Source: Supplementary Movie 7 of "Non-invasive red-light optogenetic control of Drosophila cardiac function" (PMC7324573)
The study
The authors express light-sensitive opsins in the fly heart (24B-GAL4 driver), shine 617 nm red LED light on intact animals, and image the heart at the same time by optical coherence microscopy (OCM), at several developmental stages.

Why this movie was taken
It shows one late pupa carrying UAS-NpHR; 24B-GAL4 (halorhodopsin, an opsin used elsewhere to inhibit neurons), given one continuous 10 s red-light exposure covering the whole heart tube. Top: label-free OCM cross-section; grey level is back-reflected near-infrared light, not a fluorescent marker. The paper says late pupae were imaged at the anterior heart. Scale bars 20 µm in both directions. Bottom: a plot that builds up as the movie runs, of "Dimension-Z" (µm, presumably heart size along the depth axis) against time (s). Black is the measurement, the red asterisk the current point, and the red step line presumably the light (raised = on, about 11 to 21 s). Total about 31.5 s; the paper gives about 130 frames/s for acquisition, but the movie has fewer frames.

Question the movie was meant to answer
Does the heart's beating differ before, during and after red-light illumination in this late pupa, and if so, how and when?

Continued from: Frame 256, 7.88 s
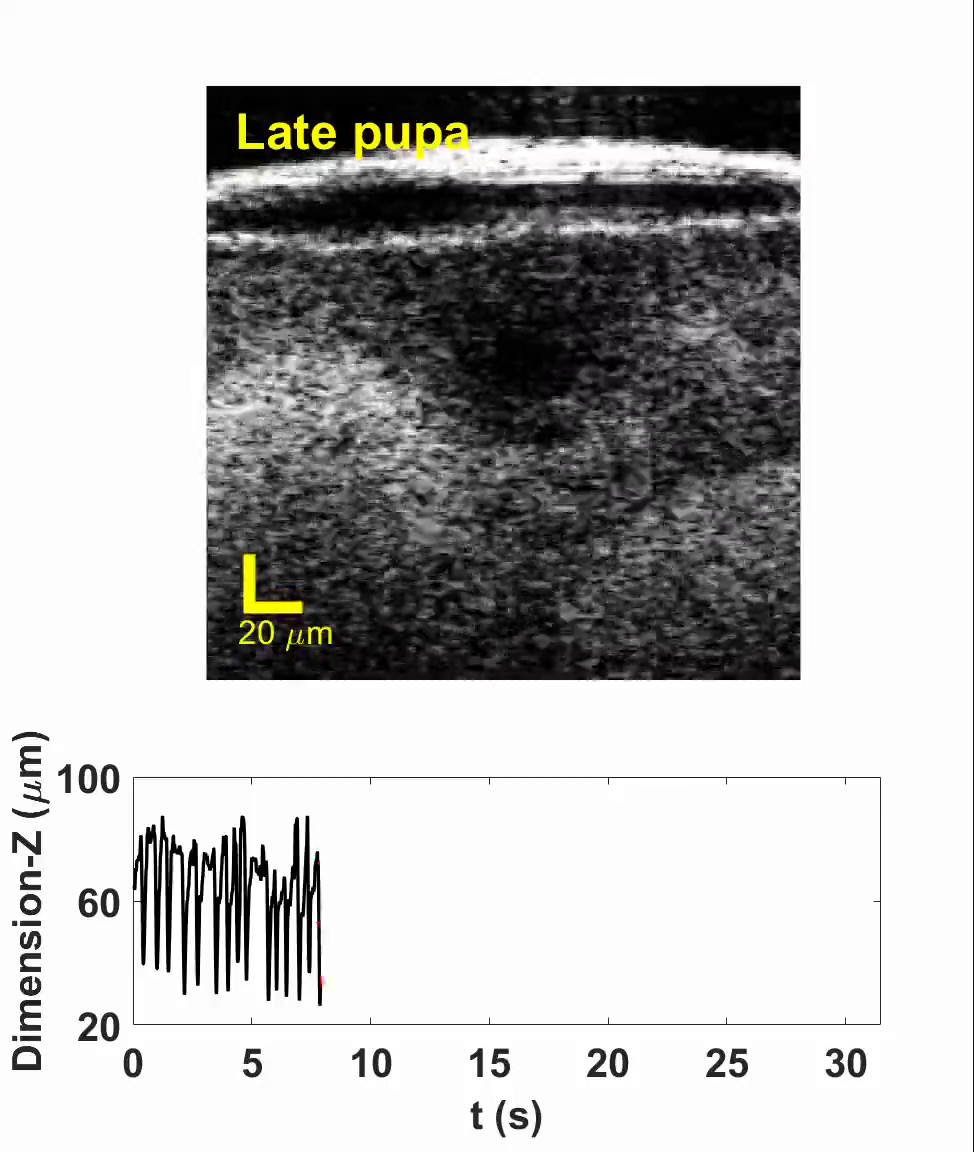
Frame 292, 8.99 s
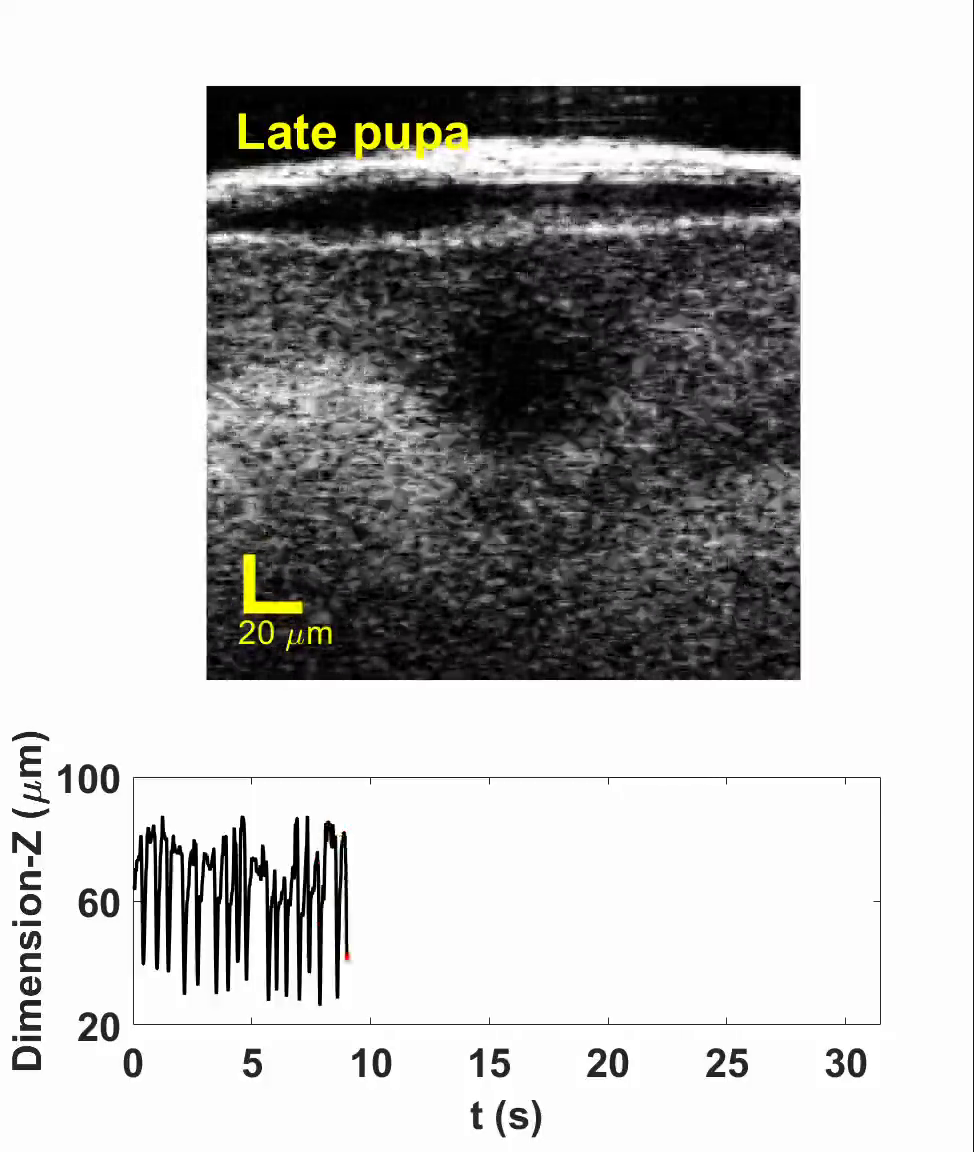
The heart breaks its quick run with one longer, fully filled cycle, then speeds up again, still with no light step. After the fifteenth squeeze the chamber reopens to about 62 µm by 8.06 s, widens and deepens to about 84 µm by 8.25 s, and stays broad near 78-85 µm for roughly 0.3 s. The sixteenth squeeze then takes it to about 29 µm near 8.6 s, a shortening of about 65% and one of the larger strokes so far.

This open hold shows that, given time, relaxation and hemolymph inflow alone can probably distend the tube that far. Even so, the lumen widens a little more just before it closes, which leaves room for a small push of hemolymph ahead of the arriving contraction.

The cycle lasted about 0.75 s, but the seventeenth contraction is already under way at 8.99 s, at about 42 µm and falling, only about 0.4 s after the last trough. The faster rate was therefore not a steady shift; the unlit pacemaker still alternates short and long intervals.

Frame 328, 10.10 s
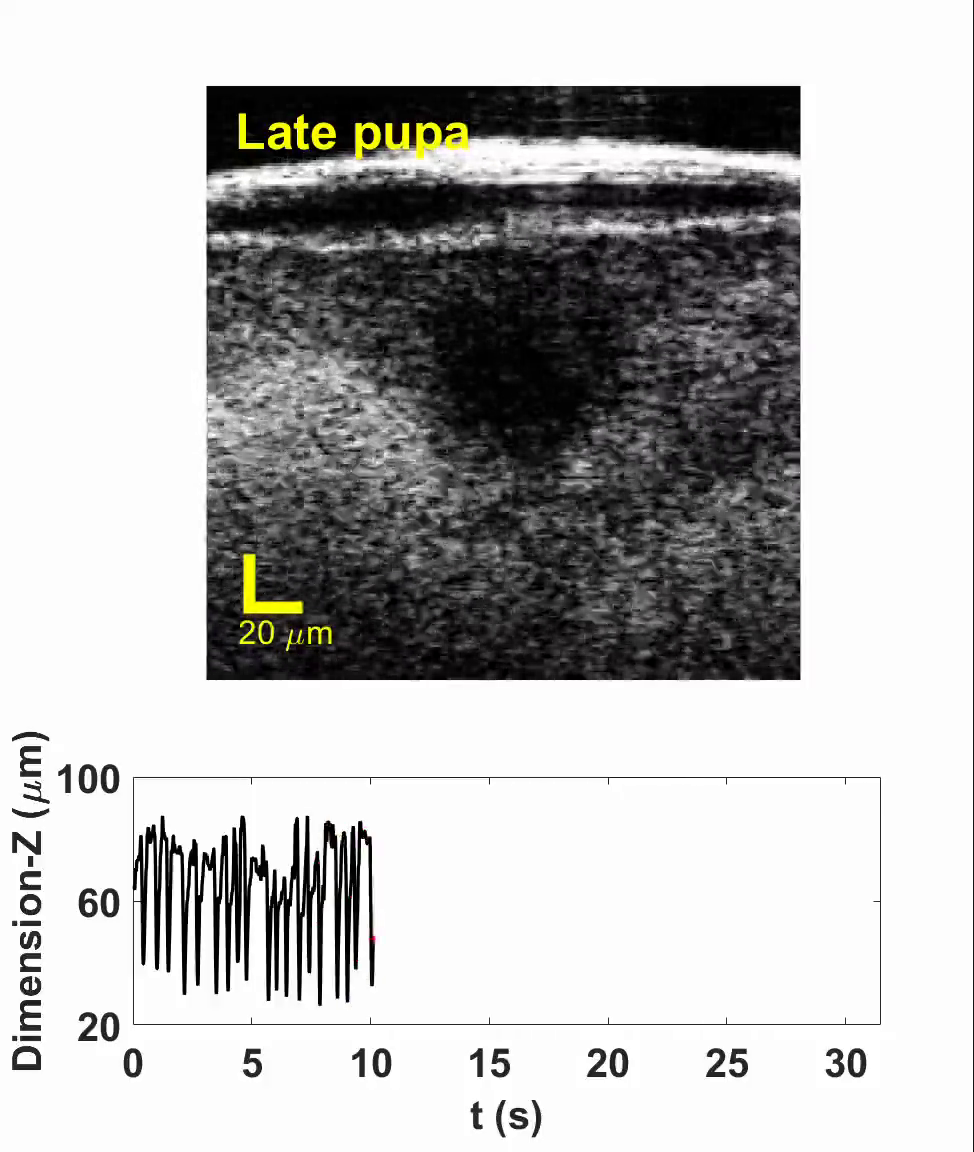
The heart runs through two quick beats and then one slower, well-filled cycle, closing about 10 s of unlit baseline. The seventeenth squeeze reaches about 27 µm near 9.0 s. The eighteenth comes only about 0.35 s later and stops at about 39 µm, although the chamber had first refilled to about 84 µm. Calcium release may have been incomplete after that short rest, but the seventeenth beat, also early, was deep, so interval alone does not set strength.

The tube then relaxes and holds open at about 79-86 µm for roughly 0.4 s, its lumen broad as hemolymph fills it. The nineteenth squeeze reaches about 33 µm near 10.07 s, and depth is already back to 48 µm at 10.10 s. The lumen looks wide for that depth, so width and traced depth do not always recover together.

Nineteen beats in 10.1 s give roughly 1.9 per second, with intervals of 0.35-0.9 s. NpHR inhibition would have to exceed that spread, most convincingly as a sustained open pause.

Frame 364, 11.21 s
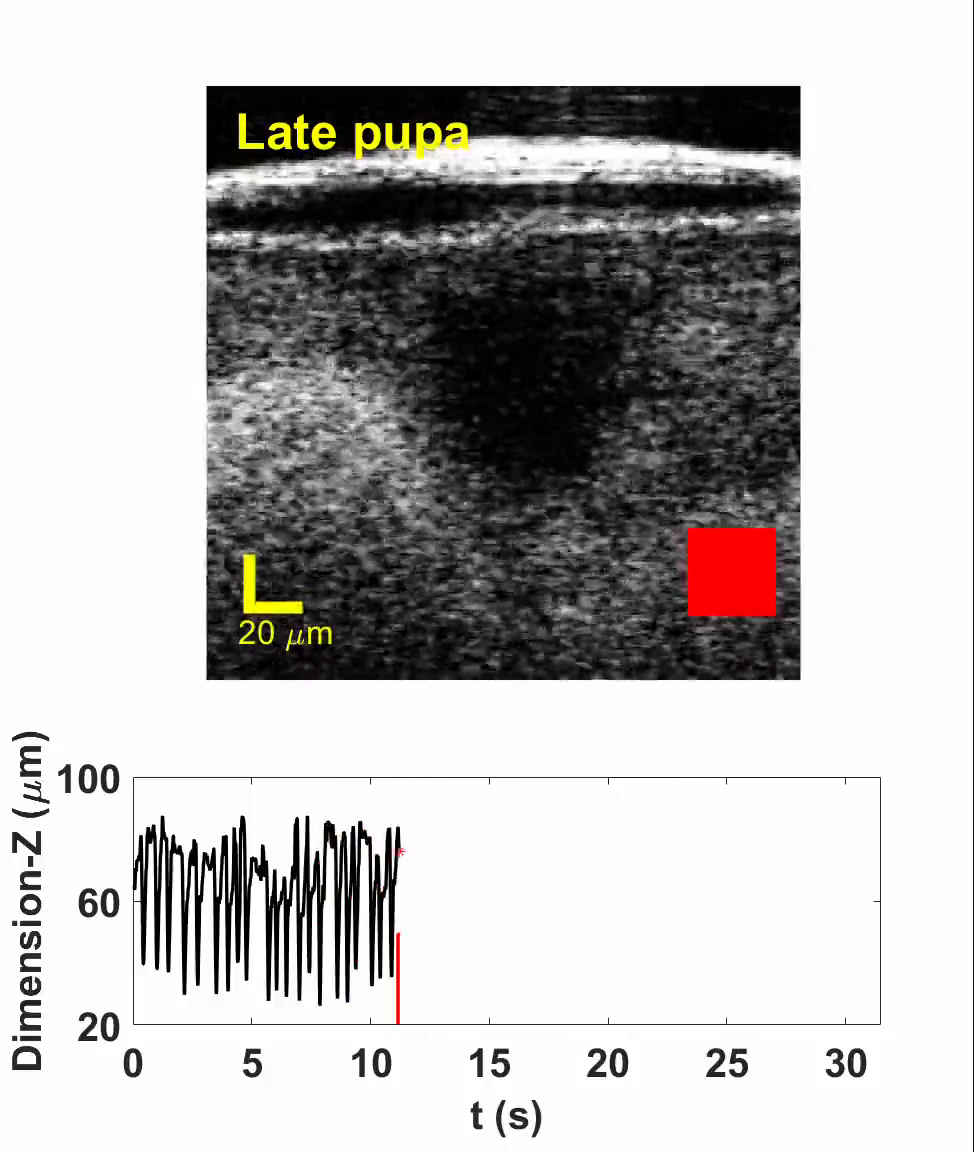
The red light comes on at about 11.15 s while the heart is already relaxed and filling, so NpHR is being switched on between beats. Two more unlit squeezes come first, near 10.4 and 10.9 s, closing the chamber to about 35 µm. That makes 21 beats before the light, still about 1.9 per second.

Refilling began before the light: depth was back to 67 µm by 11.02 s and peaked near 84 µm about as the light step rose. The broad, open lumen at 11.21 s, at about 76 µm, is therefore ordinary relaxation, not yet evidence of inhibition. The small dip from the peak could be settling or the start of another squeeze.

In neurons, NpHR current develops within milliseconds. If enough working pump is present here, hyperpolarization should oppose the pacemaker's drift toward threshold and could block the very next beat. Given baseline intervals of 0.35-0.9 s, a chamber still open well beyond about 11.8 s would be the first sign of real arrest.

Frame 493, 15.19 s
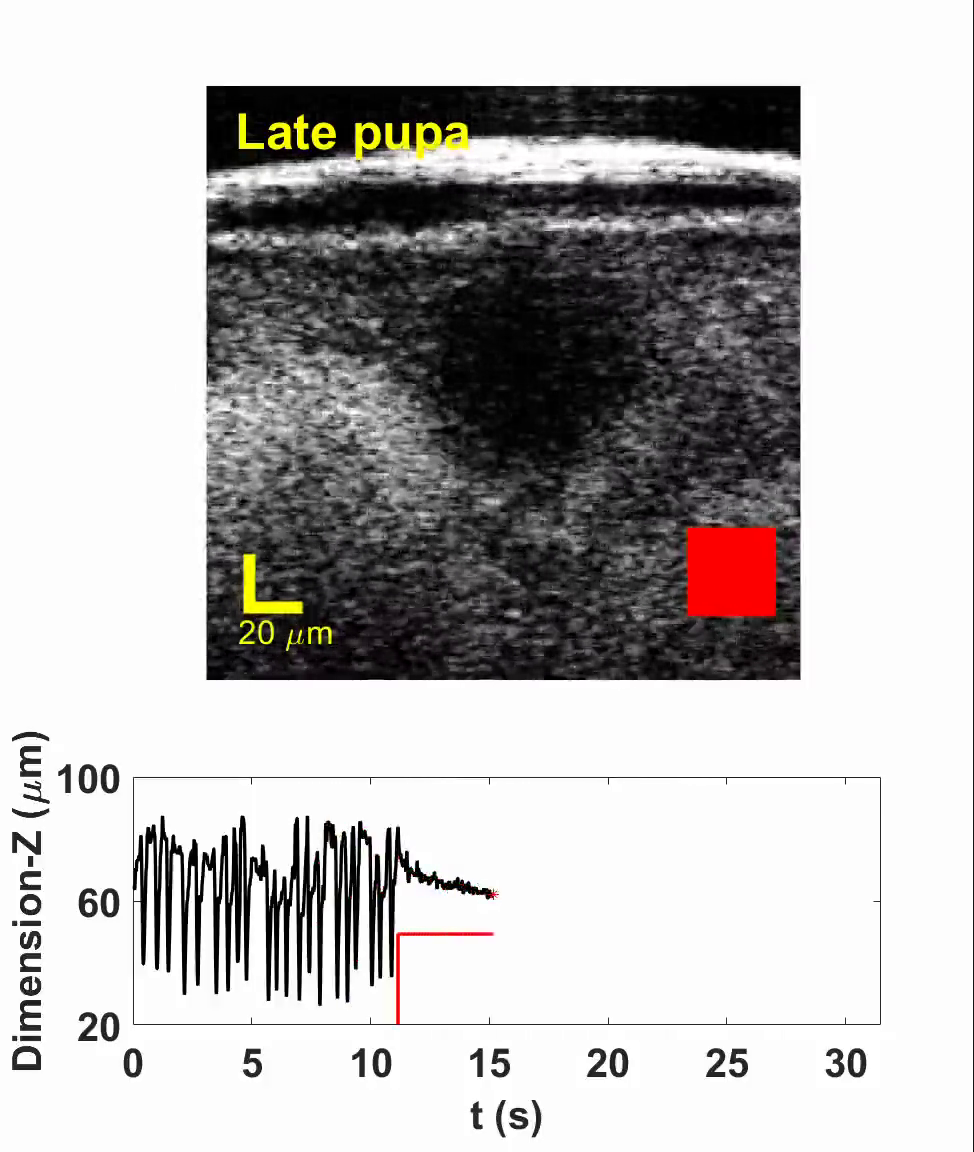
The heart has stopped, and it has stopped open. No squeeze follows the last unlit trough near 10.9 s, a silence of about 4.3 s against a longest baseline interval of 0.9 s, so about eight expected beats are missing. The dip I noted at 11.21 s was therefore not the start of a contraction. Block before the very next beat fits NpHR pumping chloride in and holding the pacemaker below threshold, with no wave of calcium release to shorten the wall. The broad lumen argues against a depolarizing block with contracture, though this movie alone has no opsin-free control for light or heat.

The arrested chamber is not static: its depth falls to about 69 µm by 11.86 s, then creeps to about 62 µm by 15.19 s, while the lumen stays wide. This decelerating shrinkage is probably hemolymph draining as pressures equalize without pumping. Alary muscles, if also silenced by 24B-driven NpHR, might pull less on the tube; slowly rising wall tone is another possibility.

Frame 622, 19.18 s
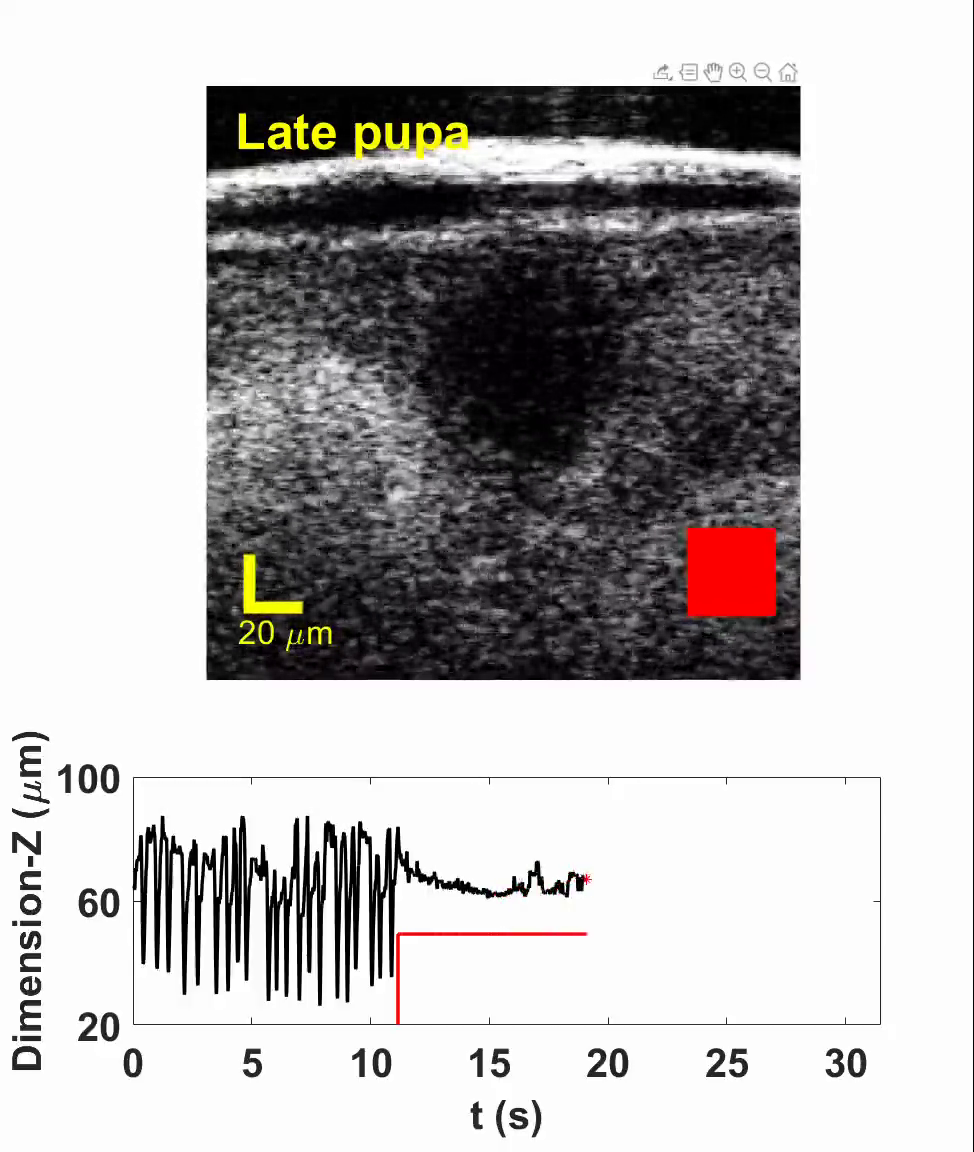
The heart stays arrested and open under continuous light. No squeeze has come for about 8.3 s, so roughly 16 beats are missing at the baseline rate, and depth never falls below about 61 µm. In neurons, halorhodopsin current declined to about a third of its peak within 10 s of continuous light (PMC6882325); any such loss here has not yet let the pacemaker escape.

The slow shrinkage levels off near 62 µm by about 15.5-16 s, as expected if hemolymph drained until pressures balanced. After that the tube itself is almost motionless: its floor, its sides and its cross-section hold to within a few percent. This argues against a steady rise in wall tone and against weak local beats.

The plotted depth wavers upward, to near 73 µm at about 17.0 s and roughly 70 µm near 18.5 s, but the lumen shows no matching change beyond, at most, a slight swelling at 17.0 s. These excursions are therefore probably uncertainty in tracing the blurred wall, rather than hemolymph moving or muscle twitching. The silenced cardiomyocytes show no sign of partial activity in this section.

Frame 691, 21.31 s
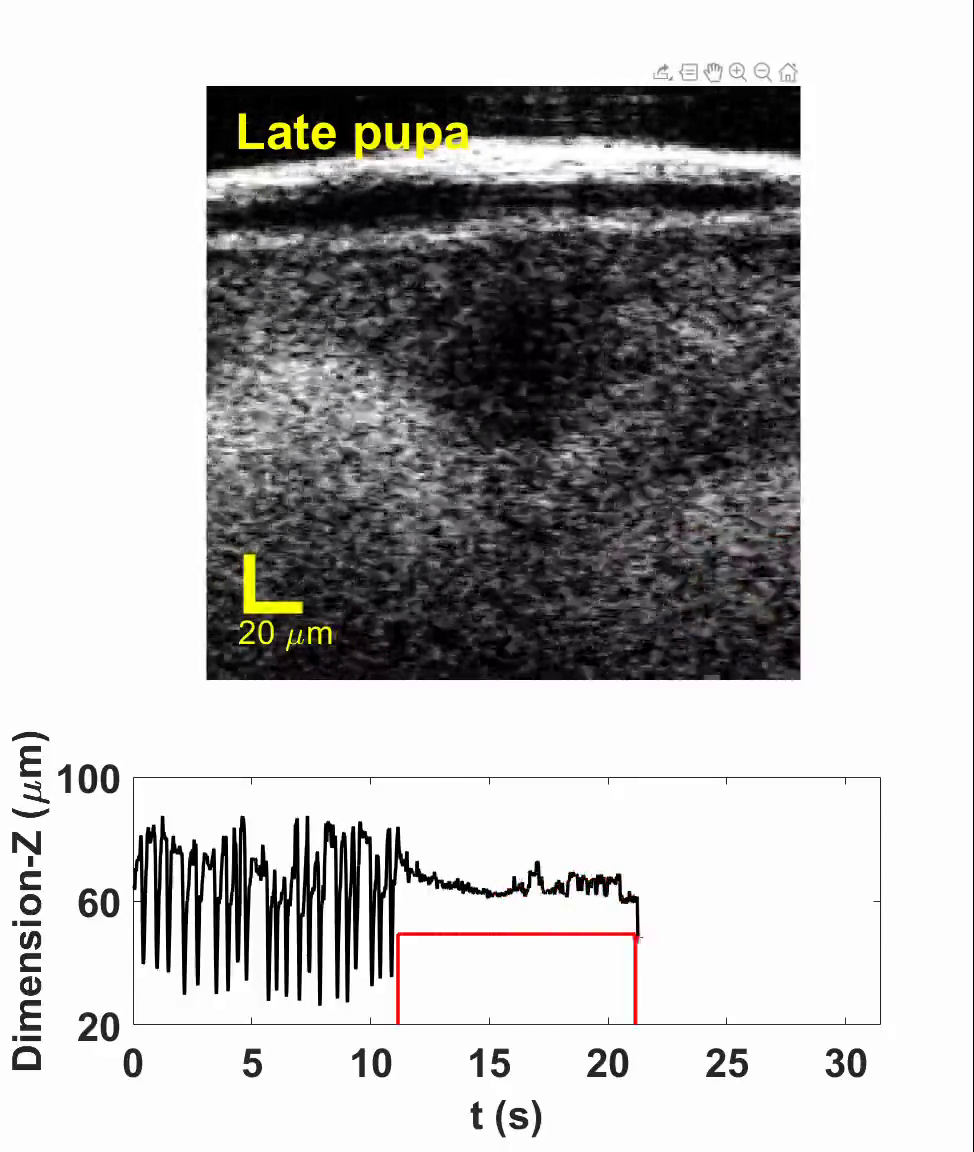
The heart contracts again almost as soon as the red light ends, so the block is readily reversible. It stayed open to the end of the exposure, making the arrest about 10.3 s long with nearly 20 beats missing. The light ends between about 21.15 and 21.2 s; the lumen is still open at 21.25 s and has closed sharply by 21.31 s. Its cross-section falls by about 60%, as in a typical baseline squeeze, so the wall's contractile force is not obviously reduced, even though the plotted depth drops only from about 60 to 48 µm.

A delay of about 0.1 s is far shorter than any baseline interval, which suggests rebound rather than a pacemaker simply restarting its cycle. In this study's larval and early-pupal arrest recordings the heart also moves within 0.2 s of light-off, so a chance escape beat is unlikely. In neurons, abrupt halorhodopsin shut-off can cause rebound firing, attributed partly to chloride loading and to currents such as Ih and T-type calcium (PMC6882325); cardiomyocytes may do something similar.

Just before light-off the plotted depth flickers between about 62 and 69 µm, then steps to about 60 µm near 20.6 s, but the lumen itself does not change, so wall tracing explains the step better than rising tone. The surrounding tissue also shifts with the squeeze, perhaps including other 24B-targeted muscle.

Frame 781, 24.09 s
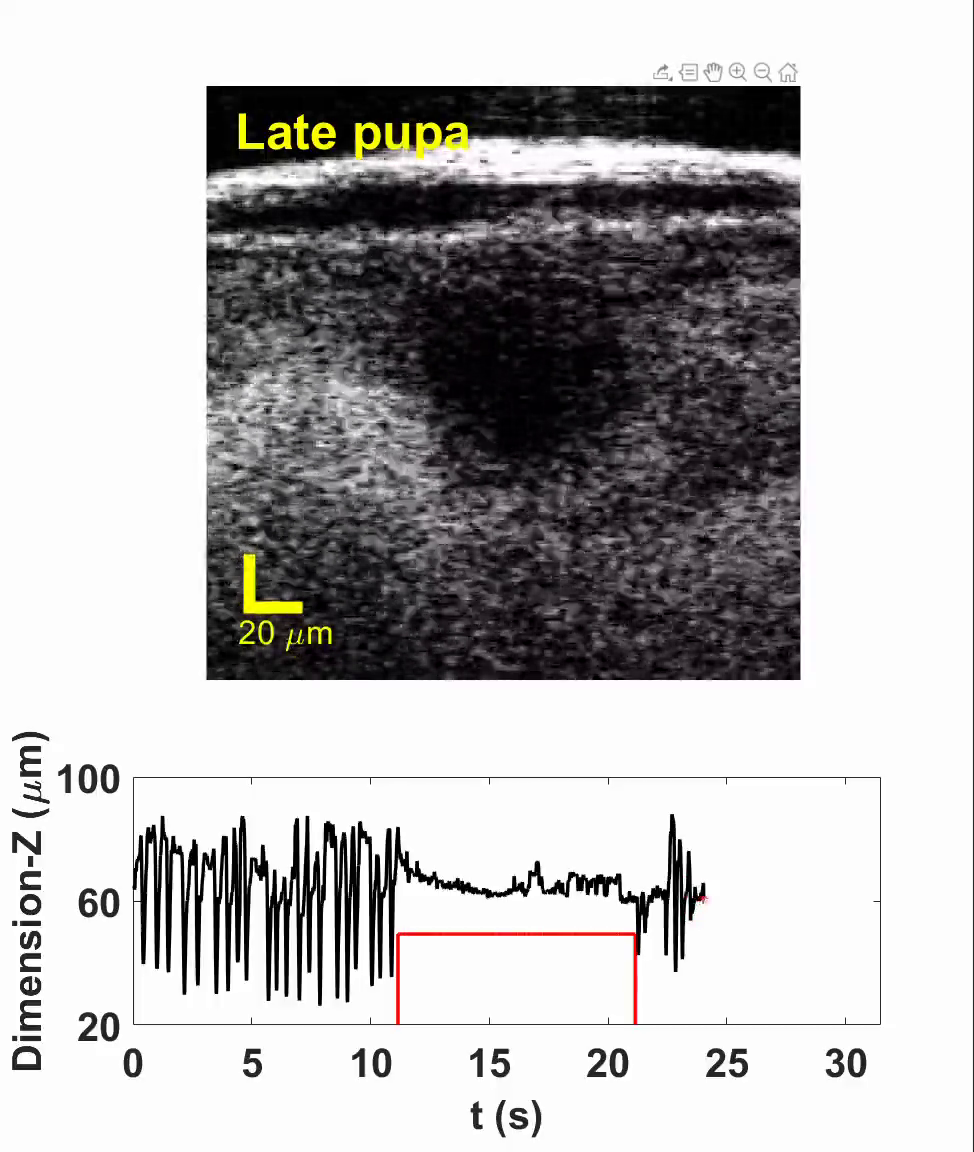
The heart is out of arrest but has not regained its baseline beat; it fires in short bursts that mix full and partial squeezes. After the closure at light-off, a weaker squeeze follows near 21.65 s. The chamber then rests open at about 62 µm until a second burst near 22.45, 22.9, 23.2 and 23.55 s. By 24.09 s the lumen is broad again, at about 61 µm.

The burst does not simply fade. The squeezes near 22.45 and 23.55 s draw the sides in about as tightly as baseline beats, whereas those near 21.65, 22.9 and 23.2 s leave more lumen open than baseline beats do. The plot understates the 23.55 s squeeze, giving it only a dip to about 54 µm. Depth shortens less than before partly because these beats mostly start from a tube only about 60-65 µm deep, so low filling as well as weaker contraction limits the stroke. Patchy recovery along the heart, or calcium stores disturbed by 10 s without beats, could make some squeezes partial.

A brief discharge followed by a pause of about 0.8 s fits my rebound idea, but a pause that long also occurred before light. After the 22.45 s squeeze the chamber refills deep and at first narrow, then broad by 22.8 s, so the wall can still stretch and fill.

